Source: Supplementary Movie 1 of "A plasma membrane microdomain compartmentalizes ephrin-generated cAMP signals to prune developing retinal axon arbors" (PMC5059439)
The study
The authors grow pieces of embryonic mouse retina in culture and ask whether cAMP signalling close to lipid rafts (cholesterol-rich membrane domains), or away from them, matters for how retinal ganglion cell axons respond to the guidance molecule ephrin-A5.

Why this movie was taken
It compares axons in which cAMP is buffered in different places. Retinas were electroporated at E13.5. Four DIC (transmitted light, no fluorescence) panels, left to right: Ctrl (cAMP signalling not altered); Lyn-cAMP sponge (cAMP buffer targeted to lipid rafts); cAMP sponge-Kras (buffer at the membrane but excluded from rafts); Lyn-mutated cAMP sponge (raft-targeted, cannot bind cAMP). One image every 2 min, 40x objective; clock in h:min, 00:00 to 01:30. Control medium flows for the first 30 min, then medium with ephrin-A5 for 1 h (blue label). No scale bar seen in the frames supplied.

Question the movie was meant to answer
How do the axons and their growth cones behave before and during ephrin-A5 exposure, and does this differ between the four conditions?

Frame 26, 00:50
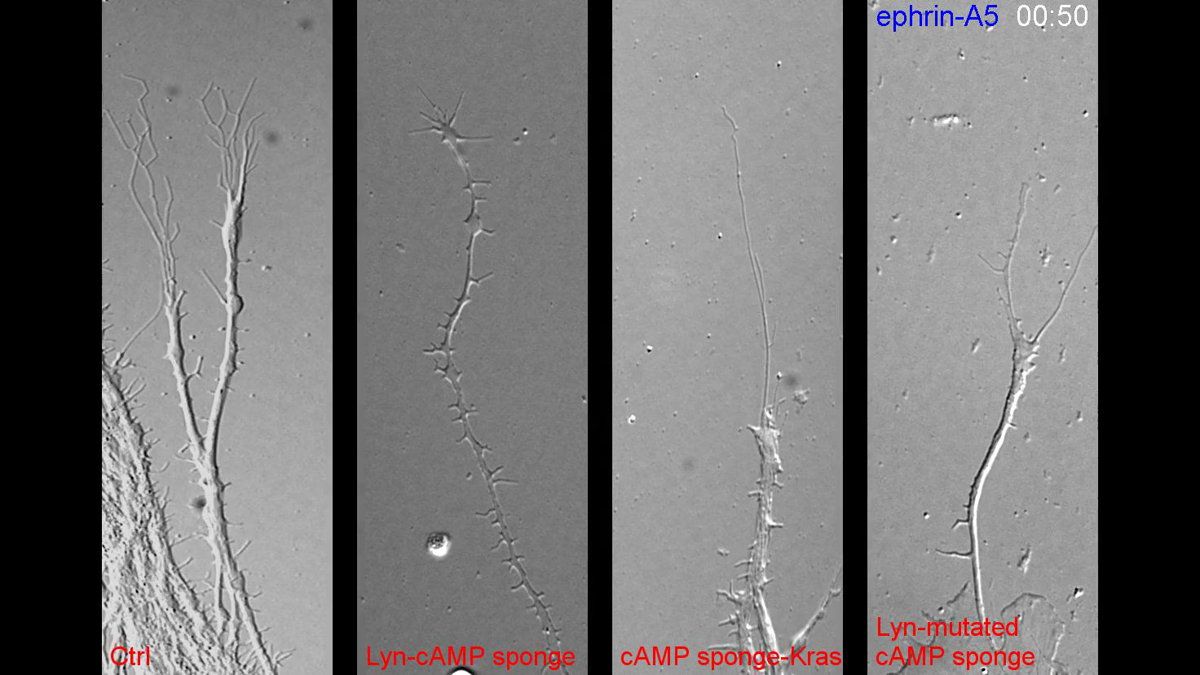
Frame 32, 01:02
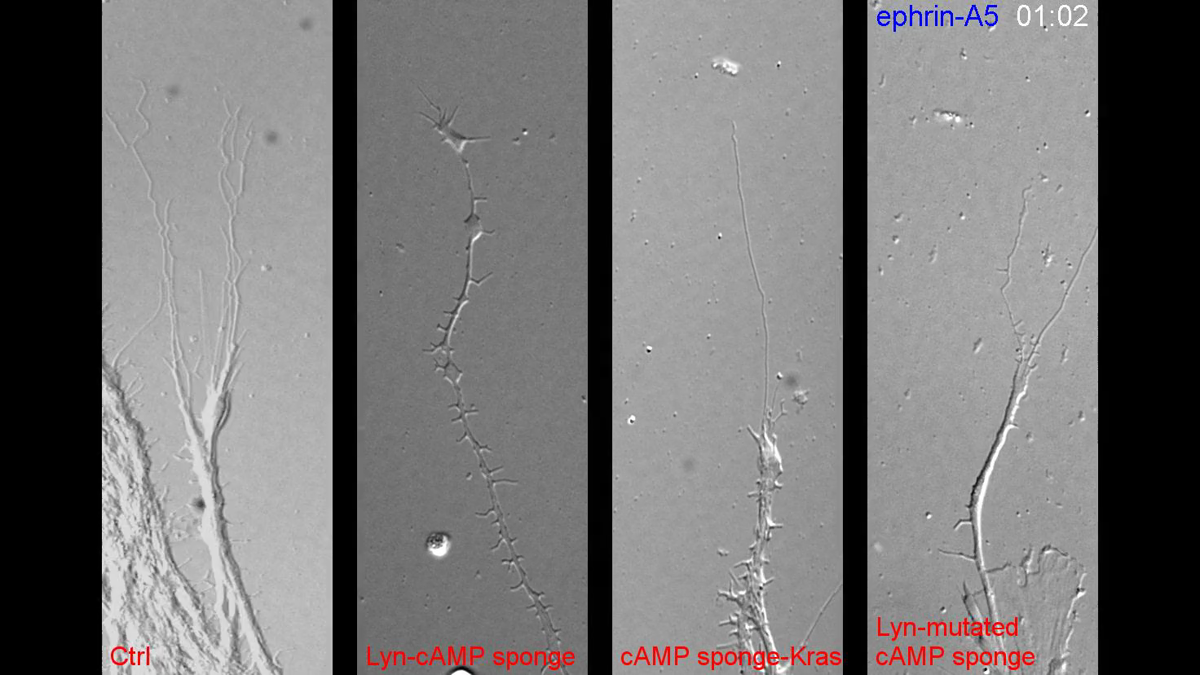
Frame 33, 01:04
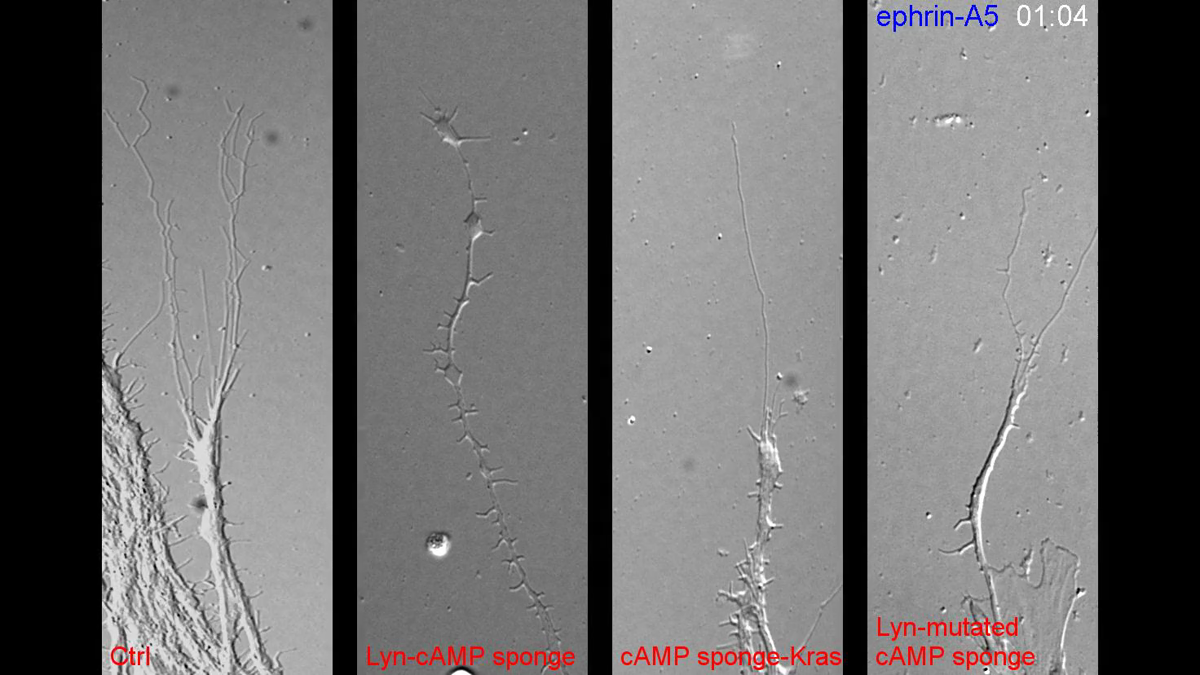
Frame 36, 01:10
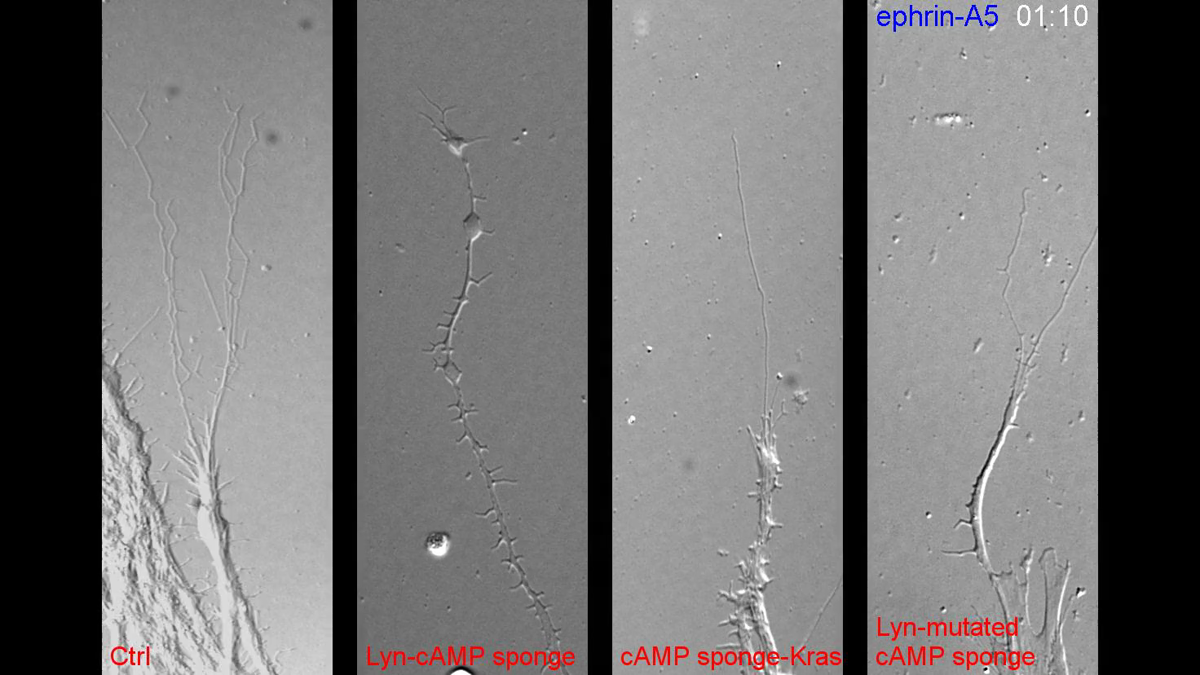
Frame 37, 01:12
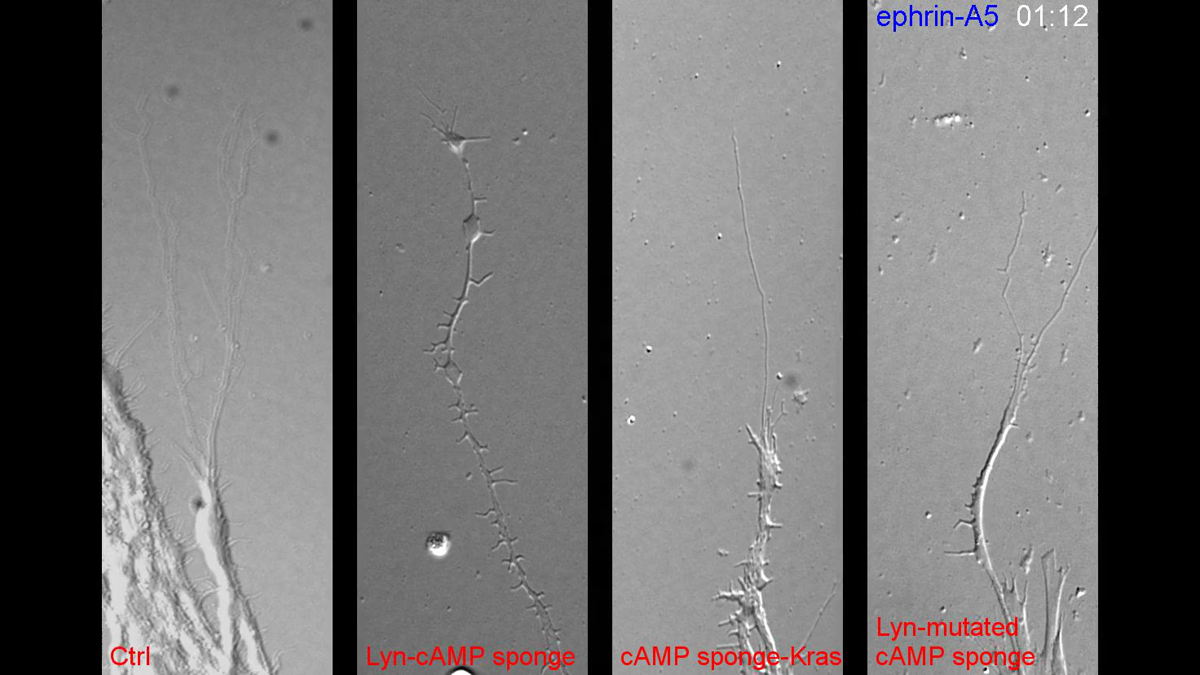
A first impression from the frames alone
Closed polygonal webs form along the shaft during ephrin-A5 and persist. Seen: by 00:46 to 00:50, small polygons with straight edges appear between neighbouring shaft filopodia at two places. They sharpen by about 01:02 and remain at 01:30; filopodia project from some corners. They form behind a tip that is losing membrane and before its final emptying. Unclear: whether they are filled membrane sheets or open loops of thin processes. Inference: neighbouring filopodia may join and be held taut between adhesions, or local actin assembly may make small lamellae or early branch sites. They could also brace the shaft against withdrawal.

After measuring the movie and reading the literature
Stalled axon widens into two angular patches
After a repellent was added, one mouse retinal axon that collapsed but did not pull back widened at two places into small angular patches that lasted until filming stopped, and what made them is unknown.

What is missing comes first. Nothing marks adhesion, membrane or cytoskeleton, there is one Lyn-cAMP sponge axon, and no medium-only switch was filmed here. Cause and mechanism are untested.

Such axons collapse on ephrin-A5 but withdraw slowly. On the one shown, the first reader saw polygonal webs. They are real: two angular widenings about 3 um across, starting near 00:40-00:44, clear by 00:50, still there at 01:30. Upper edge contrast goes from between -1 and -3 background SD before ephrin to -14 at 00:50 and -21 at the end, against about 0.5 for blank segments. Drift and brightness jumps do not explain them.

At 2 of 2 sites the shaft itself opens into two edges, so these are not webs beside it. The upper interior is shaded as a filled, probably raised body; the lower may be a thin sheet or an open gap. The shaft just behind the upper site loses about half its DIC contrast. Local shaft widening is the simplest account.

Several checks went against a richer reading. Corners coincide with earlier filopodia, but filopodia are so dense that about half of all shaft positions would. Signal gain at the upper site is weak once scaled to a debris bead. An automatic width count fires in every panel before ephrin and misses most upper-site frames, so it cannot show specificity. If stalling made plates, other stalled axons should have them: the COx axon is smooth and the SMase axon has only small bumps, one fixed axon each. A beaded axon after ceramide and ephrin shows that swelling also occurs on an axon that did retract. In the movie, 1 of 3 other panels forms brief filled patches at its withdrawing front, and an axon without ephrin in Movie 2 keeps an angular widening throughout, perhaps a fork. A possible open loop precedes ephrin on the same axon.

The passages read do not describe the widenings, though Fig. 5b at +60 min pictures both. The nearest opened work is flow-induced varicosities, which form in seconds; what remains new is slow onset and angular shape in one axon. No claim about the buffer or ephrin as cause is justified. Counting lasting widenings in the 19 Lyn-cAMP sponge and 76 control axons already filmed, with a medium-only switch, is the next test.

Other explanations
Actin veils or early branch sites (about 15%): angular outline with filopodia at corners fits; no ruffling or branch in 40 min, upper site looks raised. Untested, no actin marker.
Varicosity or beading from flow or early damage (about 17%): known in cultured neurons, beads appear on an ephrin-treated axon in Supplementary Fig. 2; against, flow varicosities form within seconds, these 8-10 min after the switch and angular. No medium-only switch to exclude it.
Splayed or looped microtubules (about 5%): fits the two edges at the lower site; untested.
Filopodia joining into an open loop (about 3% for both sites): a candidate loop is seen at the lower site, left side, at frame 16 before ephrin; excluded for the filled upper site, not for the lower.
Focus or crossing artefact (<1%): stable over 20 frames.
Bracing against withdrawal (first reader): untested; could be a consequence of the stall.

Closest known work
Nearest opened: PMC7886671, review of axonal varicosities induced within 5 s by fluid puffing, partly reversible. Same: focal shaft swelling in cultured CNS axons. Differs: mechanical trigger, seconds, hippocampal neurons, no repellent. Left as new: only slow onset and angular shape on one repellent-stalled retinal axon.
PMC5059439 (source, opened in passages): pictures this axon, does not describe the widenings.
PMC9406316 (opened): mechanical contact sets local axon width; varicosities in unsupported holes.
PMC4805541 (opened): actin waves widen neurites; they travel, these stay.
PMC8610419 (opened): actin patches precede filopodia; smaller, no stalled shaft.
Lateral extensions along trailing axons after collapse: recalled only, not found by search, a lead not a test.

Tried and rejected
Largest-component mask failed. Opened-mask area too coarse. Automatic width outliers across eight panels fire on forks, filopodia and thick bundles and miss most upper-site frames, so it neither supports nor excludes specificity. Corner-to-filopodium coincidence withdrawn as evidence after the chance test. Tip-to-node transfer not shown. My earlier statement that the node clearly gains signal is withdrawn: frames 17-18 are already as high as many late frames. Late rounding into a bead rejected after matching resolution.

